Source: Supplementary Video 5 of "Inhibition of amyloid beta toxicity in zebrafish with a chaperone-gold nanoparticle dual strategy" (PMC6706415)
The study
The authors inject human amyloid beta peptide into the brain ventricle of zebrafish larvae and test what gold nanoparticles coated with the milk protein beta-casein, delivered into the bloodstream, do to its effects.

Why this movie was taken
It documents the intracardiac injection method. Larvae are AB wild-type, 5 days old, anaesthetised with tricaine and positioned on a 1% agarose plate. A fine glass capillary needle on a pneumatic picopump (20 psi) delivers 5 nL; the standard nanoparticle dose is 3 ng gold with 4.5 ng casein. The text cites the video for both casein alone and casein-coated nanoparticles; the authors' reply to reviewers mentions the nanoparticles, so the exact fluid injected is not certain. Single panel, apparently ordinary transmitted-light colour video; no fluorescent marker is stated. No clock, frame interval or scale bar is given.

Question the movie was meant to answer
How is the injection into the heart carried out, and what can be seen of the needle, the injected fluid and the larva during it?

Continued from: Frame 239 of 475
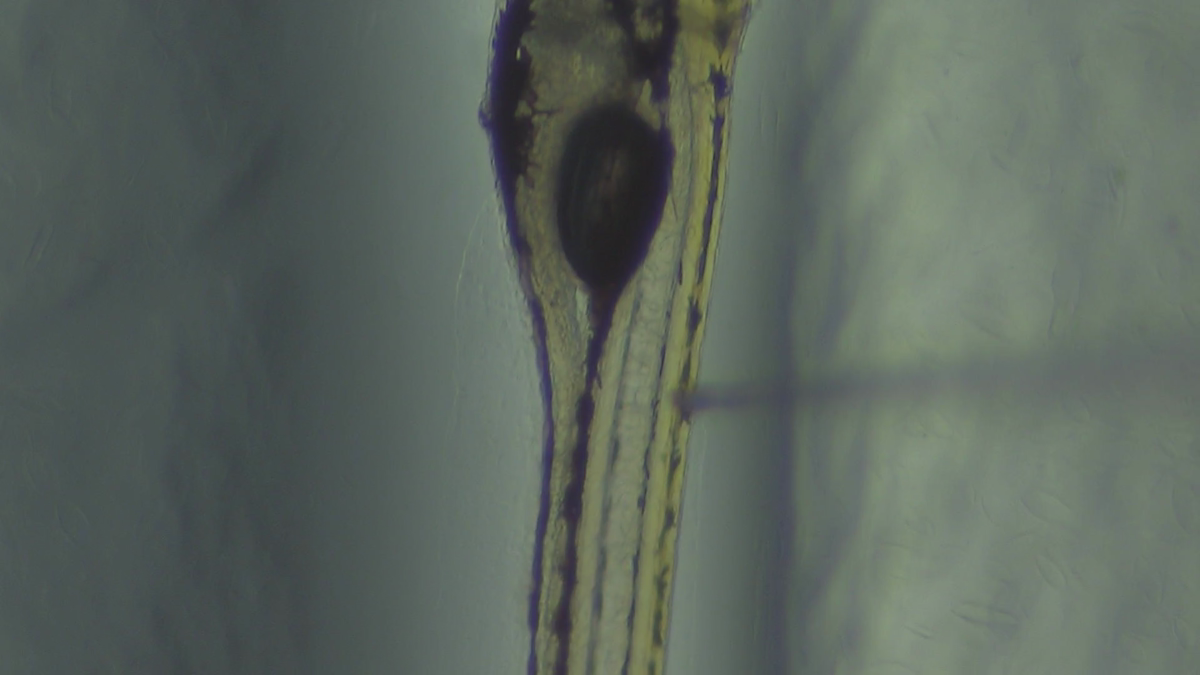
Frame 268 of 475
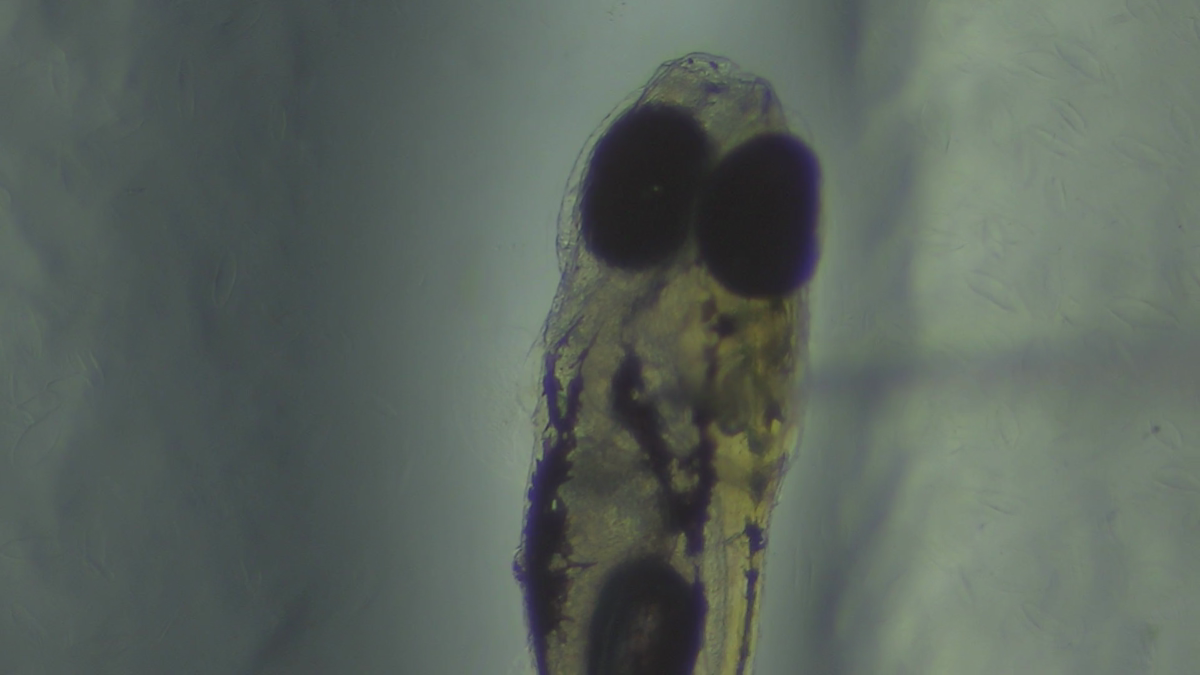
The second larva has been carried under the needle until its heart region comes into view, and its circulation is still unentered. Its head slides in quickly until about frame 258, then almost stops, so the operator has probably reached the injection position. The eyes, ear and swim bladder keep their spacing and the trunk does not bend, so the larva makes no swimming effort, again compatible with tricaine.

The heart should lie in the translucent throat tissue between the eyes and the forked front end of the belly pigment, but neither chamber nor beat is resolved. The blurred capillary ends beside the back of the head, on the dorsal side as before, without denting skin. A small pigmented bump on the belly level with the front of the swim bladder is a different structure from the probable vent, which passed earlier and much farther toward the tail.

A broad, rounded and very thin membrane spreads beyond the ventral outline, level with the heart region. Its place and shape suggest a splayed pectoral fin, which in larvae is thought to stir water over the skin for gas exchange rather than to propel the body (PMC4097112). Thin membranes at this edge are therefore normal anatomy, so the flap on the first larva's throat is weak evidence of puncture.

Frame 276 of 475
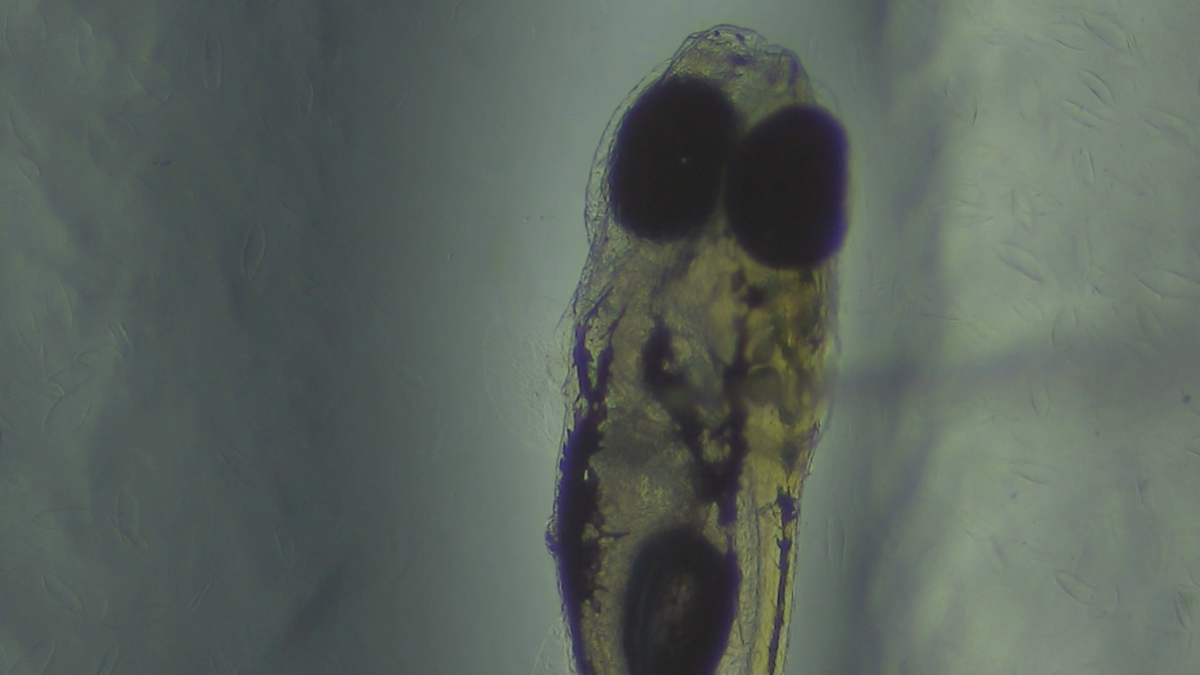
The operator makes another passive adjustment of the second larva, and its circulation still appears closed. Between frames 268 and 272 the eyes, belly melanophores, swim bladder and agarose marks shift together, headward and dorsally, then almost stop. The body neither bends nor shortens, so the plate moved rather than the muscles, and the lack of a struggle again fits tricaine.

The capillary stays nearly fixed while the larva slides beneath it, so its blurred shade now crosses slightly farther tailward. A rounded structure in the ear region becomes clearer, probably because it was uncovered. The last note placed the capillary's end beside the head, but a faint shade over the ear, reaching toward the middle melanophore stripe, suggests the tip already overlies the animal. Its blur and the undented skin suggest it is still above the tissue.

No swelling or fluid appears. The presumed heart lies farther ventrally, and its beat remains unresolved.

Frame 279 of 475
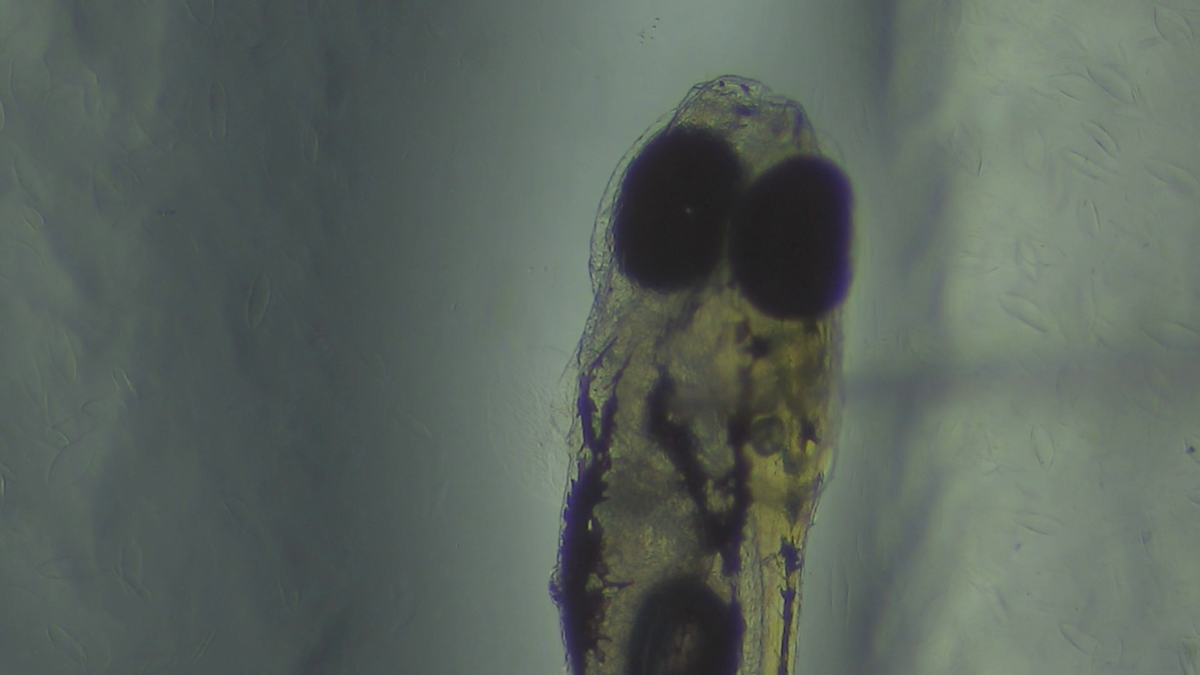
The second larva is still being positioned, and its circulation shows no sign of entry. Its eyes, melanophores and swim bladder move tailward together with the agarose marks over all three frames. Their spacing does not change and the trunk does not bend, so the plate is carrying the animal without any muscle contraction.

The capillary stays almost fixed, so it now crosses farther headward on the body, about level with the front of the forked belly pigment. This probably aligns it with the heart, which should lie ventrally there. The middle melanophore stripe loses its hooked look and a rounded ear structure, possibly an otolith, sharpens as the blurred shade moves off them. Neither tissue has changed, which supports the idea that the out-of-focus tip already overlies the larva. The skin is not dented, no swelling appears, and the heartbeat remains unresolved.

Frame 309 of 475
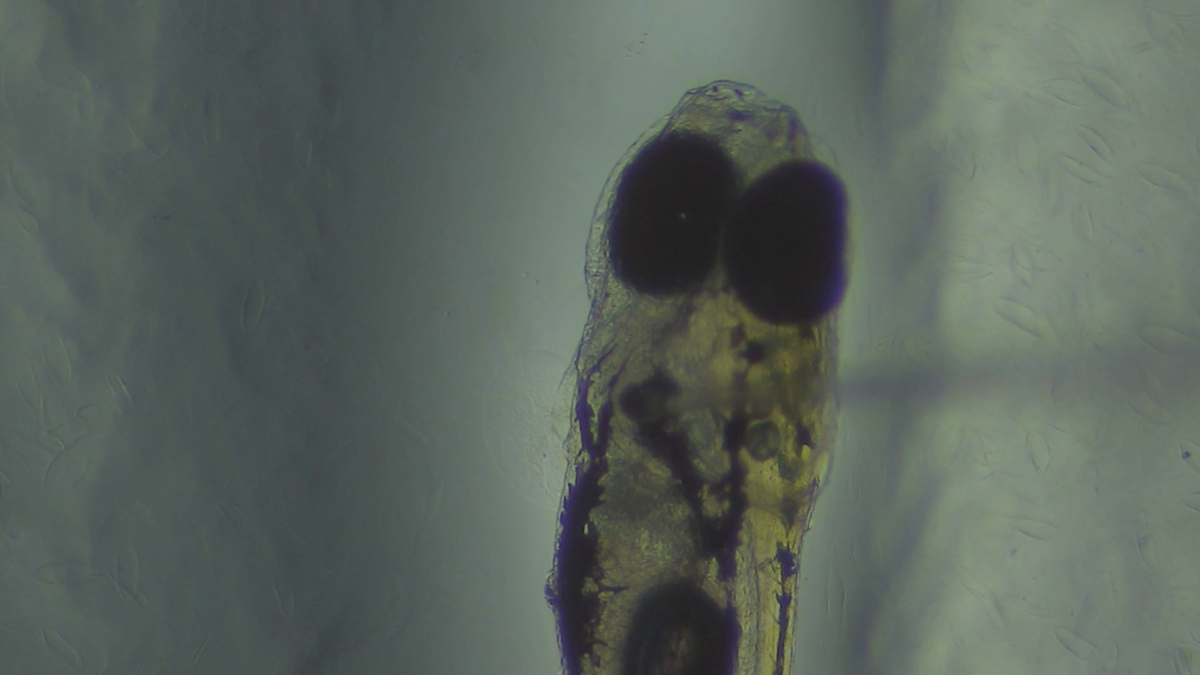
The second larva's circulation still appears closed while the capillary makes its final approach, its tip now probably hanging over the tissue just dorsal to the presumed heart. The front end of the middle melanophore stripe develops a hook that lengthens toward the belly from about frame 284 and becomes a broad, rounded dark patch by frame 309. Melanophores disperse pigment over minutes and within their own outline, so this is more likely the glass, or a droplet at its tip, bending the stripe's image as it advances. The first larva's stripe also looked hooked under the glass, and its hook vanished when the glass moved off. Dark fluid in the tip is possible but cannot be separated from this distortion.

The shaft beside the back of the head looks slightly darker and better defined, which fits lowering. The skin stays undented, and the ear, eyes and swim bladder keep their spacing, so neither contact nor injection is evident. A small shared shift with the agarose marks is passive. Heartbeat remains unresolved.

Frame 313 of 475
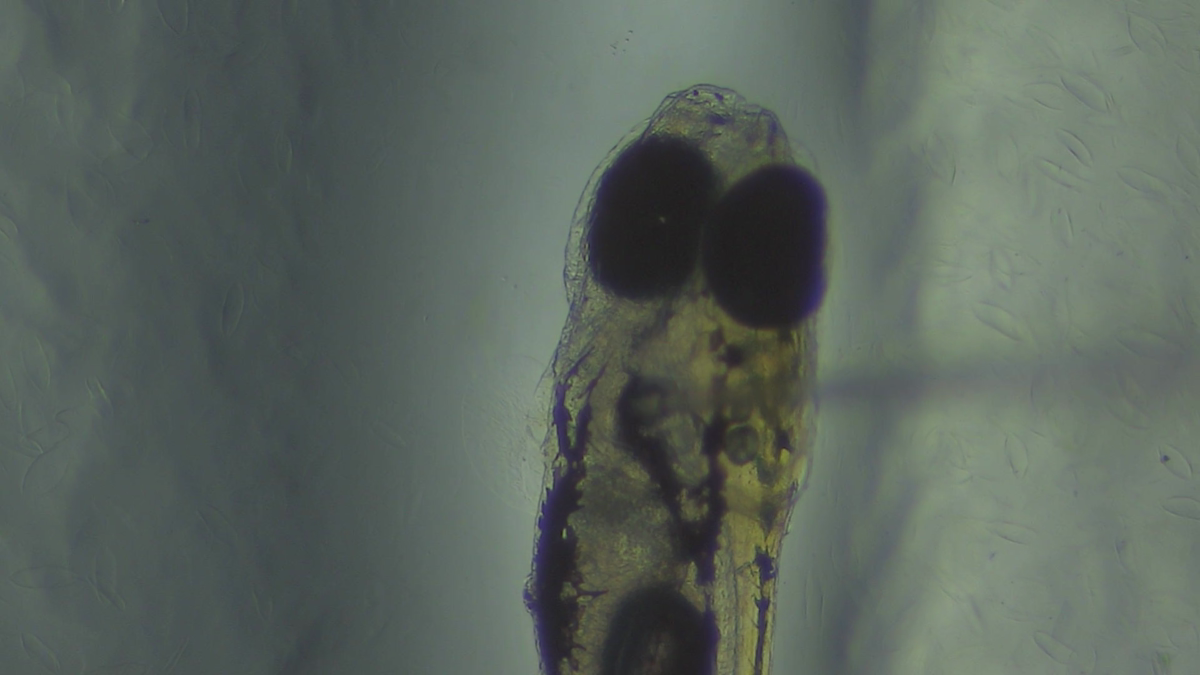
The second larva's circulation still appears closed, and the dark patch dorsal to its presumed heart is now better explained as melanophore pigment seen through the glass. In a single frame the patch starts to open, and by frame 313 the middle stripe's front end is a curved dark rim around a paler centre. Melanophores move pigment far too slowly for this, so the tip, or a droplet or meniscus around it, is probably refracting the stripe differently as the two shift relative to each other. This weakens the earlier suggestion of dark fluid in the tip, since no dark material moves into the surrounding tissue.

The eyes, swim bladder, belly melanophores and agarose marks shift together toward the belly side, so the plate carries the larva while the shaft stays nearly fixed. The trunk does not bend, which again fits tricaine. The skin is not dented and the belly does not swell, so neither puncture nor injection is evident. Heartbeat remains unresolved.

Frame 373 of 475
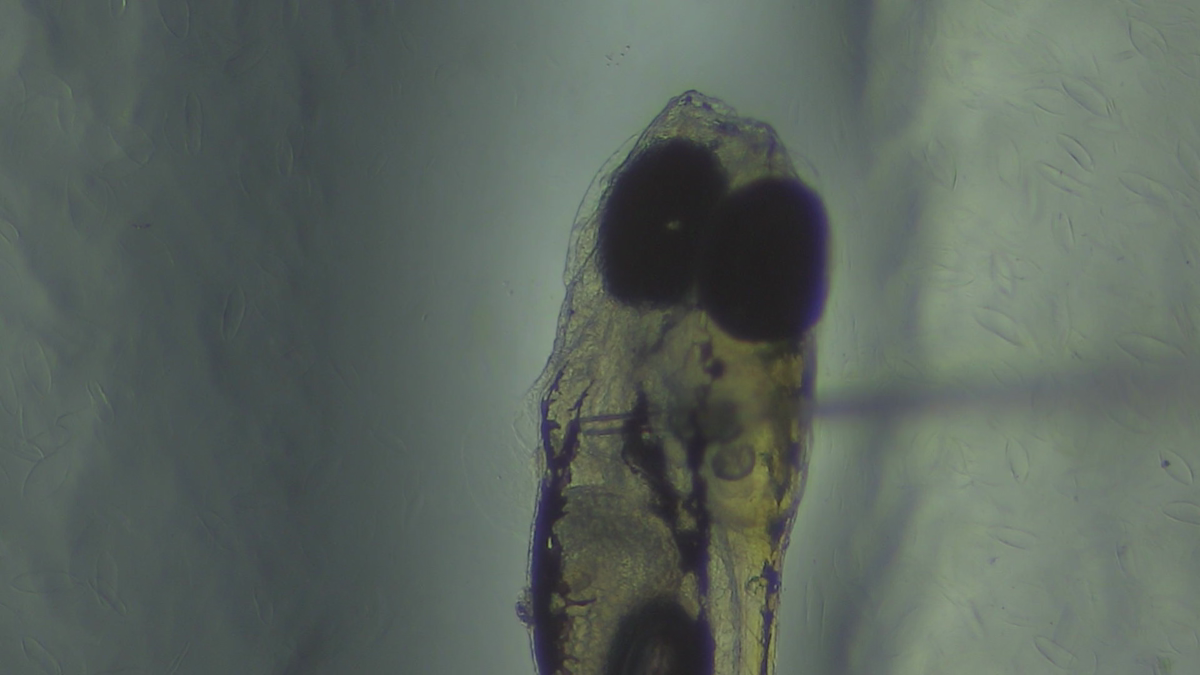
The second larva's body is now mechanically loaded by the capillary, whose fine end has reached the ventral tissue near the presumed heart. From about frame 343 the glass emerges past the middle melanophore stripe as faint twin lines, and by frame 373 these reach the forked belly pigment. The stripe's hook straightens as the tip passes, supporting refraction through the glass rather than pigment movement or dark fluid.

Between frames 363 and 373 the eyes, otolith and swim bladder shift tailward while the agarose marks stay fixed. The eyes crowd together and the snout outline narrows, so the needle has probably pushed and slightly rolled the larva. No trunk bend or struggle follows, which strengthens the case for anaesthesia now that contact is likely.

A rounded front border sharpens in the tissue ahead of the swim bladder, probably liver or yolk turned or pressed into clearer view. The swim bladder moves no farther than the otolith and the belly does not bulge, unlike the first larva's pulse, so injection is not evident. Puncture depth and heartbeat remain unresolved.

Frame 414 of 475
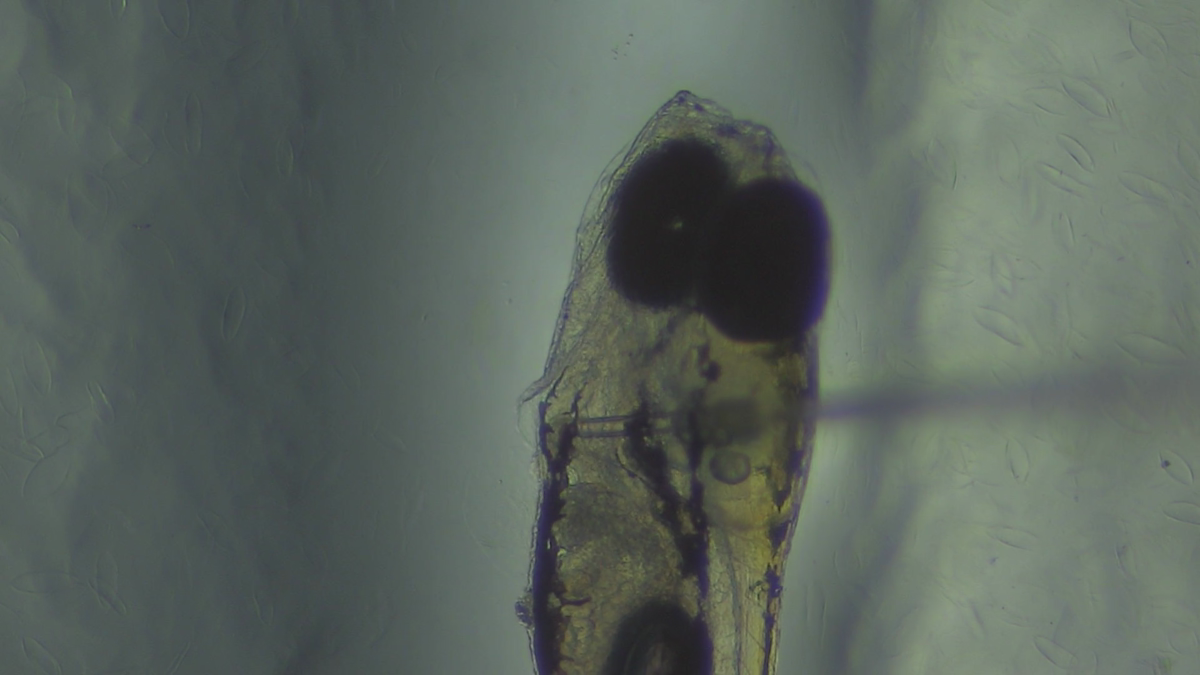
The second larva's body wall stays under sustained load from the capillary, and a thin fold now stands out where the throat meets the front of the belly pigment. A small irregularity there becomes pointed by about frame 393 and persists, while the throat outline flattens and the ventral-side eye shifts slightly dorsally. The agarose marks stay fixed, so this is local deformation and slight rolling. The fold could be skin crumpled by the glass. However, it is joined on its head side and free toward the tail, and a faint rounded rim already lay beside it at the start of this interval. It may therefore be the edge of the gill cover, or of a fin, tilted into profile by the roll. A similar step formed in the first larva before its swelling.

The twin lines of the glass still end at the forked belly pigment. The shaft, otolith and front pigment creep slightly tailward together, suggesting that glass and tissue are mechanically coupled, though pressing and penetration cannot be separated.

The belly does not bulge, its tissue colour stays steady and the swim bladder holds its shape, so no fluid pulse is evident. The trunk does not bend under prolonged contact, further supporting anaesthesia. Heartbeat remains unresolved.

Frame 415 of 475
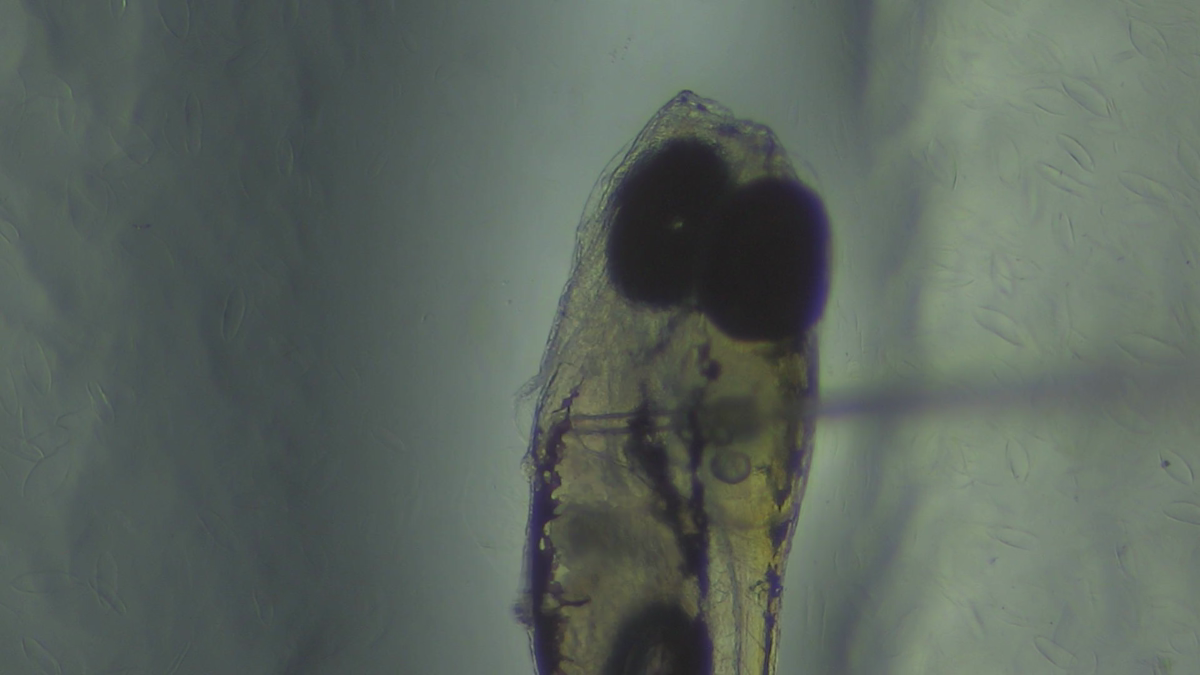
The second larva's front belly expands abruptly within a single frame, probably because the pump has delivered a pulse of fluid through a tip already inside the body. The ventral wall bulges outward, its step flattens, and bright gaps open among the belly melanophores as the skin stretches. Pigment redistribution within those cells would be far too slow. The glass, otolith and eyes barely move, which argues against plate motion, muscle contraction or a new needle thrust, although sudden release of stretched tissue could contribute.

Just tailward of the glass, the rounded border I called liver or yolk smears and a paler zone opens ahead of a dusky patch. Tissue shoved tailward during the exposure would smear in this way, so the border has probably moved rather than disappeared. The patch was already faintly present and is probably the same organ, not coloured fluid. The throat close to the tip, however, turns slightly redder in this same frame while trunk muscle does not. This fits reddish fluid leaving the glass, as colloidal gold would look, although movement and focus could contribute.

The swim bladder shifts little, unlike in the first larva. Filling of the heart or venous inflow cannot be separated from leakage around the yolk or liver, so bloodstream delivery and heartbeat remain unresolved.

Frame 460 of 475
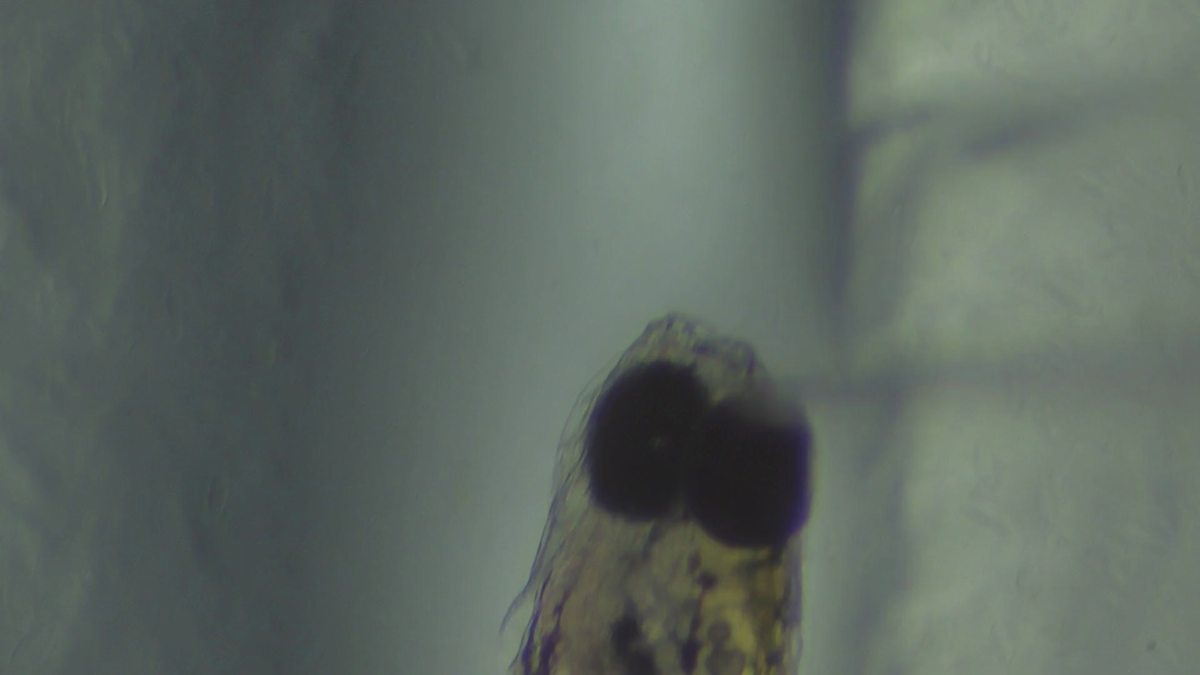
The second larva receives another push of fluid, its belly and throat turn visibly redder, and the capillary is then withdrawn. The first expansion holds with little recoil until frame 428. Between frames 428 and 429, with the glass still seated, the presumed liver and front belly jump tailward and the swim bladder is shoved dorsally and slightly tailward. The eyes stay almost still, so this is probably a second pulse, as in the first larva.

The reddish tint deepens in steps with both pulses. It spreads through the front belly around the presumed liver and gut, then strengthens in the presumed pericardial region and throat after withdrawal. The tissue just behind the eyes shows no comparable change during the pulses. The timing favours injected fluid, probably the red gold colloid, over a focus change, but blood from the wound could add to it. Trunk muscle gains only a weak tint, which does not prove circulation. The local spread suggests that at least part of the dose enters the pericardial or body cavity.

The twin lines start to fade near frame 438 and have left the ventral tissue by about frame 445. By frame 453 the middle stripe is undistorted and two otoliths are clear, so the dusky disc under the shaft was probably the front otolith seen through glass. The throat fold opens into a thin flap with a rounded rim. That rim was present before either pulse, so leaking fluid did not raise it; a gill-cover or fin membrane is as likely as torn skin.

No struggle appears. By frame 460 the plate has carried the larva passively tailward. Heartbeat, survival and bloodstream delivery remain unproven.

